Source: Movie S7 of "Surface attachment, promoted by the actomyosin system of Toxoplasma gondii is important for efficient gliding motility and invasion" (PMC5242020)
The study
The authors compare T. gondii mutants lacking core parts of the actomyosin system (actin ACT1, myosin MyoA, myosin light chain MLC1) to work out what this system does during gliding, attachment and invasion.

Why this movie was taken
It belongs to the real-time invasion assays. Parasites of the act1 conditional knockout (the actin gene is removed by rapamycin-induced excision) were mechanically released, added to human foreskin fibroblasts (HFF) in a glass-bottom dish and filmed once they had settled. A single panel in transmitted light (DIC, greyscale); no fluorescent marker is described for the movie itself. 40x objective, one frame per second, 67 frames; the printed clock (min:s) runs from 00:00 to 01:06. The scale bar is unlabelled; the matching figure states 10 µm. Time since rapamycin is not stated for this clip.

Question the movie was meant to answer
What does an act1 knockout parasite do on contact with a host cell; does it enter, and if so, over what time and with what changes in shape or position?

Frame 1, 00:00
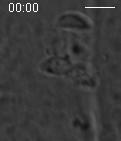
Toxoplasma tachyzoites are crescent-shaped parasites that must enter a host cell to multiply. Normally, micronemes at the apical tip secrete adhesins, and rhoptries inject RON proteins into the host membrane, where AMA1 on the parasite binds them to form a ring-like moving junction. In the standard model, MyoA with its light chain MLC1, anchored in the inner membrane complex, pulls on short actin filaments coupled to adhesins, driving the parasite through the ring in well under a minute and leaving it in a vacuole. Here the act1 gene has been excised, so the test is whether a parasite can still enter, how slowly, and whether it is squeezed at the junction. Residual actin protein is possible, since time since excision is not given.

At the start, a smooth, intact crescent about 10 µm long lies on or near the fibroblast, with the outline expected of a tachyzoite. Below it, an oval, granular body adjoins a second granular mass through a narrower region. That could be a parasite already constricted at a junction, two touching parasites, or a parasite beside host material. One DIC frame cannot show which side of the host membrane any of them is on, so entry is not established; progressive movement through a fixed narrowing would support it.

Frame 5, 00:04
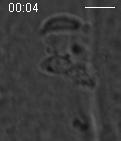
The crescent-shaped tachyzoite moves lengthwise, along its own curve, while the granular pair below stays put, which weakens the idea that the pair is an invasion in progress. The parasite's leading end, presumably apical, advances about 7 µm in four seconds. More than half of that comes in the first second, when the tip may also have swung into focus, and then it slows to a little under 1 µm/s. The rear barely moves at first, then catches up, so the body looks longer and slimmer. By the scale bar it is now about 14 µm long, against about 8 µm for a parasite in the study's slow-entry clip of the same mutant, so the bar may overstate distances and speeds.

As the rear withdraws, a small round body appears behind it, joined or almost joined by a narrow waist, close to where the rear began. This could be the last of the parasite pinched at a moving junction, or membrane left at a sticky rear attachment; the waist fits entry but does not prove it. Motion along the axis argues against drift, so force is probably coming from residual actin, an actin-independent process or the host.

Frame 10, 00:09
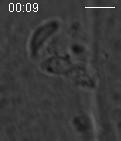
The tachyzoite is now gliding in a tight arc, apparently driven by its own traction: both ends advance about 8 µm in five seconds and the body swings around its concave side. The leading end speeds up from about 1 to about 2.5 µm/s by the scale bar. A circling control parasite in the same study moves at about 1 µm/s, with peaks near 2, so this act1-excised parasite is at least not slow, allowing for the uncertain scale. Residual actin turning over adhesins is probably the simplest explanation, but an actin-independent force or incomplete excision remains possible.

The crescent keeps its length and no narrowing travels along it, so this interval shows movement, not penetration. The small round body follows by only about 3 µm, while the gap behind the parasite widens to about 4 µm. This weakens my earlier suggestion of a pinched rear at a moving junction; it is more likely shed or trailing membrane, perhaps drawn along by a tether too thin to see. The leading end now nears the stationary granular body, without clear contact. DIC still cannot tell which side of the host membrane the parasite is on.

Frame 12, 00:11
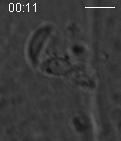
The tachyzoite keeps gliding around its concave side, and its leading, presumably apical, end now reaches the edge of the stationary granular body or lies just beside it. That end advances about 3 µm in two seconds, while the rear lags in the first second and then jumps forward by about 2 µm. This uneven advance suggests that adhesions at the rear hold briefly and then release, as they would if parasite adhesins were being shed or cleaved there, though two steps are too few to be sure.

The crescent keeps its length and shows no ring-like constriction. The granular body neither moves nor dents, so this could be contact or a pass at another focal depth. Nothing yet indicates a moving junction.

The small round body follows by about another 1 µm while neighbouring particles stay put, which supports trailing membrane on an unseen tether. The gap still widens slightly, so any tether must stretch or pay out.

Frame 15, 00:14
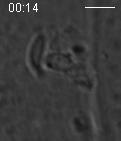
The tachyzoite is now probably touching the granular body and working its way past it rather than entering anything. Its leading end slows to under 1 µm/s for two seconds while the rear keeps closing in, so the crescent shortens slightly. In the last second the front jumps forward by about 3 µm and the length recovers, as if a hold at the front had given way.

In that same second the near end of the granular body shifts about 2 µm toward the parasite's rear and the body reshapes, while the dense particle beside it stays put. This favours contact over the pass at another depth I left open. Backward displacement is what gliding traction would produce if parasite adhesins gripped the body and were driven rearward, but recoil of stretched host material is also possible.

The crescent lies alongside the body with no travelling constriction, so there is still no sign of a moving junction. The trailing round body drifts only about 1 µm and fades as the gap doubles, so any tether is probably loosening or lost.

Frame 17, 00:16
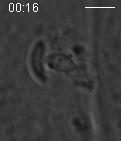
The tachyzoite keeps gliding around its concave side and is curling past the near end of the granular body, not penetrating it. Its front advances steadily at about 1 µm/s, while the rear closes in a little faster, covering about 2.6 µm in two seconds. The hold at the front has therefore gone, and traction along the body is now fairly even.

The crescent keeps its length and an even width, so no moving junction is evident along it. Its slightly tighter bend probably reflects its built-in curvature, set by the microtubule cytoskeleton, perhaps with some resistance from the neighbour.

The granular body neither springs back nor is carried farther rearward, but its near end yields sideways by about 0.4 µm, away from the parasite's flank. Any rearward grip was therefore probably brief, and a slight push from the passing parasite is plausible, though the shift is close to what can be measured. The faint round body behind the parasite drifts on by under 1 µm while the gap widens by about 2 µm, which favours shed material being left behind.

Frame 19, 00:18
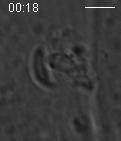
The tachyzoite keeps gliding around its concave side, wrapping past the blunt end of the granular body, and its traction is again uneven. The leading end advances a little over 3 µm in two seconds, about 2 µm of it in the first second, and the rear follows by a little over 2 µm, also more of it early. Both ends slow together this time, which fits a drag felt by the whole cell better than a hold at the rear alone. Adhesion along the flank facing its neighbour could supply that drag, but one slowdown is weak evidence.

The near end of the granular body yields sideways by another 0.5 µm, in the same direction as before and away from the parasite's flank, so the parasite is probably pushing it slightly aside while pulling mainly on the surface beneath. The leading tip now looks fainter and more tapered. It may be tilting out of focus or starting to engage a host membrane, but without a fixed, ring-like narrowing, entry is not shown. The faint round body moves only about 0.5 µm as the rear draws away, supporting its being shed.

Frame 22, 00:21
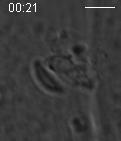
The tachyzoite continues gliding around its concave side, turning about 20° in three seconds without penetrating anything. Its rear advances about 4 µm, while the leading end covers nearly 4 µm, easing from about 1.5 to 1.1 µm/s without a hold. Traction is therefore steady along the cell, and the parasite is slipping past its neighbour rather than catching on it.

The leading tip is now dark and blunt again, so the fading I noted earlier was probably a tilt out of focus rather than engagement with a host membrane. The concave flank also looks straighter, with no narrowing along the body. The parasite may be rolling slightly about its long axis or straightening as it slides past its neighbour.

In the last second, the near end of the granular body shifts about 0.6 µm in the parasite's direction while the dense particle beside it stays put. Adhesion or friction along the flank could drag it forward, but relaxation after the earlier rearward displacement is equally plausible. The movement is close to the measurement limit.

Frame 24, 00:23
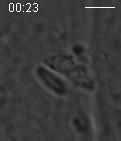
The tachyzoite's forward motion is stalling at the front while its rear keeps closing in, probably because the front has met a hold or an obstacle. The rear advances about 2.5 µm in two seconds at a fairly even pace, but the leading end gains less than 1 µm. The body therefore becomes about 1 µm shorter and visibly plumper, and turns only slightly. Earlier holds at the front gave way, but this one has not yet.

The concave flank straightens further, which strengthens the idea that the parasite is rolling about its long axis, as in helical gliding. Roll or tilt could also account for some of the shortening, so true compression is uncertain. A stalled front could precede entry, but the leading end is broad, with no ring-like constriction.

The near end of the granular body now reaches about 1 µm farther toward the space the parasite's rear has left. It may be relaxing into that space or being drawn rearward by the parasite's adhesins, though a focus shift could also reveal this edge.

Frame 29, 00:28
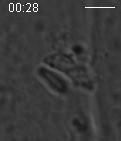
The tachyzoite has almost stopped gliding and seems to be rolling about its long axis instead. Over five seconds its leading end shifts only about 1 µm, partly sideways toward the granular body, and its rear about 0.5 µm, whereas earlier it covered 1-2 µm each second. The flank facing its neighbour, once concave and then straight, now bulges outward, while the outer flank has flattened. A rigid crescent turning over would show this reversal, which supports the roll I suggested earlier; bending or a change in tilt is less likely but possible.

In normal tachyzoites, roll accompanies forward travel in helical gliding. Here it continues with little advance, so adhesion or an obstacle at the front probably blocks the forward component, or traction is fading.

The granular body keeps its outline and place. The parasite's front stays broad, and no ring-like narrowing appears, so this pause could precede entry but does not show it.

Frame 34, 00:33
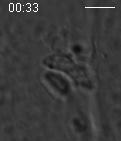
The tachyzoite's rear is moving forward again while its front stays held, so the cell is shortening against a near-fixed front. The rear advances nearly 3 µm in five seconds, speeding up from about 0.3 to 0.5-0.8 µm/s after the first second, while the main body's front end gains only about 0.5 µm. The outline loses about 2 µm of length, becoming an oval with a broader rear and a more convex flank facing the granular body. This weakens my suggestion that traction was fading; residual force or the host may be driving the rear.

In the last two seconds a faint, small dark patch appears just ahead of the front, where nothing lay before. It could be the apical end starting through a junction and passing below focus, which would also explain the lost length. The subpellicular microtubules and inner membrane complex resist compression, so the alternative is tilt of the long axis, perhaps with continuing roll. No narrowing is resolved yet, so entry is possible but not shown.

The granular body moves back by only about 0.3 µm toward the flank the parasite is vacating, and the dense particle barely moves, so neither is being dragged noticeably.

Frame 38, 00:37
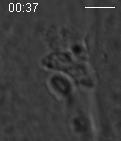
The tachyzoite may now be starting to enter the host cell. Its rear keeps advancing at about 0.6 µm/s while the main body's front end stays nearly fixed, so that body loses over 2 µm of length and becomes a plump oval. Over the same four seconds the faint patch ahead of that front darkens, reaches about 3 µm in length and stays narrower than the body behind. If it is the apical part already through a moving junction and below focus, the body would be sliding forward through a fixed narrowing, which would explain the missing length better than tilt alone. Tilt plus displaced host material remains possible, because the narrowing is not sharply resolved.

Residual actin, an actin-independent motor or host membrane activity could provide the force. The host is active nearby: a host edge or fold shifts about 3 µm toward the dense particle, but it lies beyond the granular body and nothing visible links it to the parasite. The near end of the granular body moves back by about 0.5 µm toward the flank the parasite is leaving, so it is probably relaxing rather than being dragged.

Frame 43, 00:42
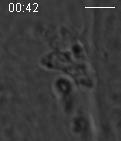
The tachyzoite is probably now invading: its body is passing front-first through a nearly fixed narrowing. Over five seconds its rear advances about 2 µm, roughly 0.4 µm/s, and the rounded part behind the narrowing loses a similar length. Meanwhile the slender part ahead lengthens from about 3 to 5 µm and stays in line with it. Tilt alone would not lengthen the front in step, so I now favour a moving junction over tilt or displaced host material.

The front part is about half as wide as the part behind, as expected if the junction squeezes the cell, and its faintness fits a position inside the host at another depth. The near-round rear suggests it is also tipping upright. No ring is resolved, and neither junction proteins nor the vacuole membrane are labelled.

Entry continues smoothly without the earlier stalls. Residual actin, another parasite force or host membrane could drive it. The granular body barely moves, so it is not being dragged in.

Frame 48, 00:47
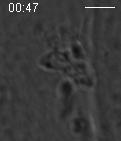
The tachyzoite keeps moving through the narrowing, and more of its body now lies ahead of it than behind. The slender part lengthens by about 2 µm to roughly 7 µm, while the rounded rear shrinks from about 5 to 3.5 µm across and advances about 2.2 µm. The narrowing itself hardly shifts. One part gaining as the other loses is what passage through a moving junction anchored to the host cortex would produce, so the case for invasion is stronger. The rear also loses its bright centre, probably because it is thinner or tipping back toward the focal plane, so part of its shrinkage may be optical.

From about 00:45 the front curves to one side, suggesting that the elastic crescent shape is recovering once past the constriction. The rear travels at roughly 0.4 µm/s, as fast as before, without a stop. In other work, entry slows as the nucleus reaches the junction and actomyosin mutants usually stall there [PMC6893294]. This parasite shows no such arrest as its bulky part goes through, although the nucleus is not visible and the driving force remains unidentified. The rear is still outside the narrowing, so entry is incomplete.

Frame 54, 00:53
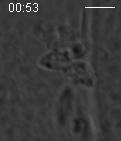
The tachyzoite's rear now passes through the narrowing, so entry is probably complete about 20 s after the front first appeared beyond it. The rear advances a little more slowly, at about 0.3 µm/s; its bulb shrinks gradually until 00:50 and is gone at 00:51, while the front advances about 2.5 µm. By 00:53 the waist has disappeared and the parasite is an evenly slender, gently curved body with low contrast. Bulb and halo vanish while the granular body stays sharp, so a general focus shift is unlikely. Relief of squeezing as the cell clears the junction fits best, with its elastic pellicle then restoring its shape inside the host, presumably in a vacuole. Membrane sealing behind it cannot be seen.

The final passage shows no stall, and the total time matches the smooth 20-30 s reported for control tachyzoites [PMC3954763]. Gene excision therefore did not block this entry, but residual actin cannot be excluded.

The dense particle beside the granular body rounds up without visible connection to the parasite, perhaps through host movement or its own tilt.

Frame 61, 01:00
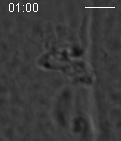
The tachyzoite has stopped advancing and is settling into a broader, more curved shape, as expected once a parasite clears the junction and its pellicle is no longer squeezed. Neither end advances steadily over these seven seconds. The body widens within the first two seconds, then one flank bows outward until a crescent about 12 µm long is visible again by 00:58. Its middle stays pale, and the end nearer the granular body fades, so a slight roll or tilt could contribute.

The abrupt stop suits completed entry: normal tachyzoites typically halt once inside the vacuole. A pause just beneath the host cell is not excluded, because neither vacuole membrane nor sealing can be seen.

The dense particle loses its halo and flattens on the side facing the granular body while a nearby host fold tilts by about 1 µm. Its earlier rounding therefore reversed, and host surface movement probably explains both changes rather than the parasite, which lies on the other side of the granular body.

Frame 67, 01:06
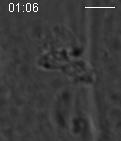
The tachyzoite now rests where it stopped, which supports completed entry over a brief stall, since earlier holds were followed by renewed advance. Neither end moves forward in these six seconds, and the crescent keeps its length and pale middle. The end nearer the granular body looks compact and dark again, so its earlier fading was probably a slight tilt or roll.

The fibroblast surface is still active: beyond the granular body, a host fold swings over within a second, and a thin, arched edge persists there, probably a lamella or ruffle. It lies away from the parasite, so it gives no evidence that the host pulled it in.

This act1-excised parasite therefore glided, paused and probably entered in about 20 s, squeezing through a fixed narrowing and then regaining its shape. Excision did not prevent that, but one clip cannot separate residual actin from an actin-independent force. The vacuole and its sealing remain unseen.

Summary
*Toxoplasma* tachyzoites normally use MyoA and short actin filaments, coupled to secreted adhesins, to glide and to drive themselves through a moving junction into a host cell. This act1-excised parasite still did what looks like both. From 00:00 to 00:23 it glided around its concave side at roughly 1-2 µm/s, with one clear hold at the front (00:11-00:13), and slid past a granular body, displacing its near end by about 2 µm, without entering it. From 00:23 its front stalled, and by 00:28 the cell had probably rolled about its long axis. After 00:28 the rear closed in on a nearly fixed front. A faint front part appeared beyond a narrowing at about 00:32 and was a distinct slender piece by 00:37. The front then lengthened while the rounded rear shrank (00:42-00:50), as expected if a junction anchored to the host was squeezing the body. The rear cleared the narrowing at 00:51-00:53. The parasite stopped, regained a crescent shape by 00:58 and stayed there until 01:06, probably inside a vacuole. What powered this remains unknown.

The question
The movie answers this partly. The parasite probably enters, in about 20 s from the front's first appearance near 00:32 to the rear's clearance at 00:51-00:53, after about 10 s of stalling. That matches the 20-30 s reported for control parasites [PMC3954763], whereas another act1 knockout in this study still has a rounded rear behind a waist minutes after entry began, so speed varies within the mutant. The parasite shortens and rounds behind the narrowing, is about half as wide ahead of it (00:42), then slides through and recovers its crescent (00:58-01:06). Its final rear end lies near where the narrowing stood, which supports complete passage. DIC shows neither junction proteins, the vacuole nor membrane sealing, so intracellular position is inferred. One parasite cannot give entry frequency, and without time since excision or an actin measurement, actin-independent entry is not shown. By the scale bar the gliding crescent is about 14 µm long, against about 8 µm for the parasite in the slow-entry clip, so distances and speeds may be overstated; times are unaffected.

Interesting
The parasite circles counterclockwise in the image, the direction known for circular gliding [PMC3906025]; a control and another act1 knockout in the study also circle counterclockwise, at about 1 µm/s. Chirality may come from the cytoskeleton and adhesin arrangement, with residual actin supplying traction. Path and direction are clear, but the cause is uncertain. Tracking parasites at set times after excision, with actin measured in each cell, would test this.

Before entry, the front stalls and the flanks exchange curvature (00:23-00:28), suggesting roll without advance. Roll might help apical engagement or reflect a blocked helical glide, which normally includes a 180° roll [PMC3906025]. I am moderately confident of the roll, but not of its role. Fast 3D imaging with an apical marker and labelled RON proteins could time it against junction formation.

The rear slows only gradually, from about 0.6 (00:33-00:37) to 0.4 (00:37-00:47) and 0.3 µm/s (00:47-00:53), then the body springs back to a crescent. Actomyosin mutants usually stall when the nucleus reaches the junction [PMC6893294], but this parasite does not stop. Either its nucleus passed easily or enough actin remained; tilt also affects these measurements. Volumetric imaging with labelled junction and nucleus, with host actin perturbed separately, could identify the resistance.

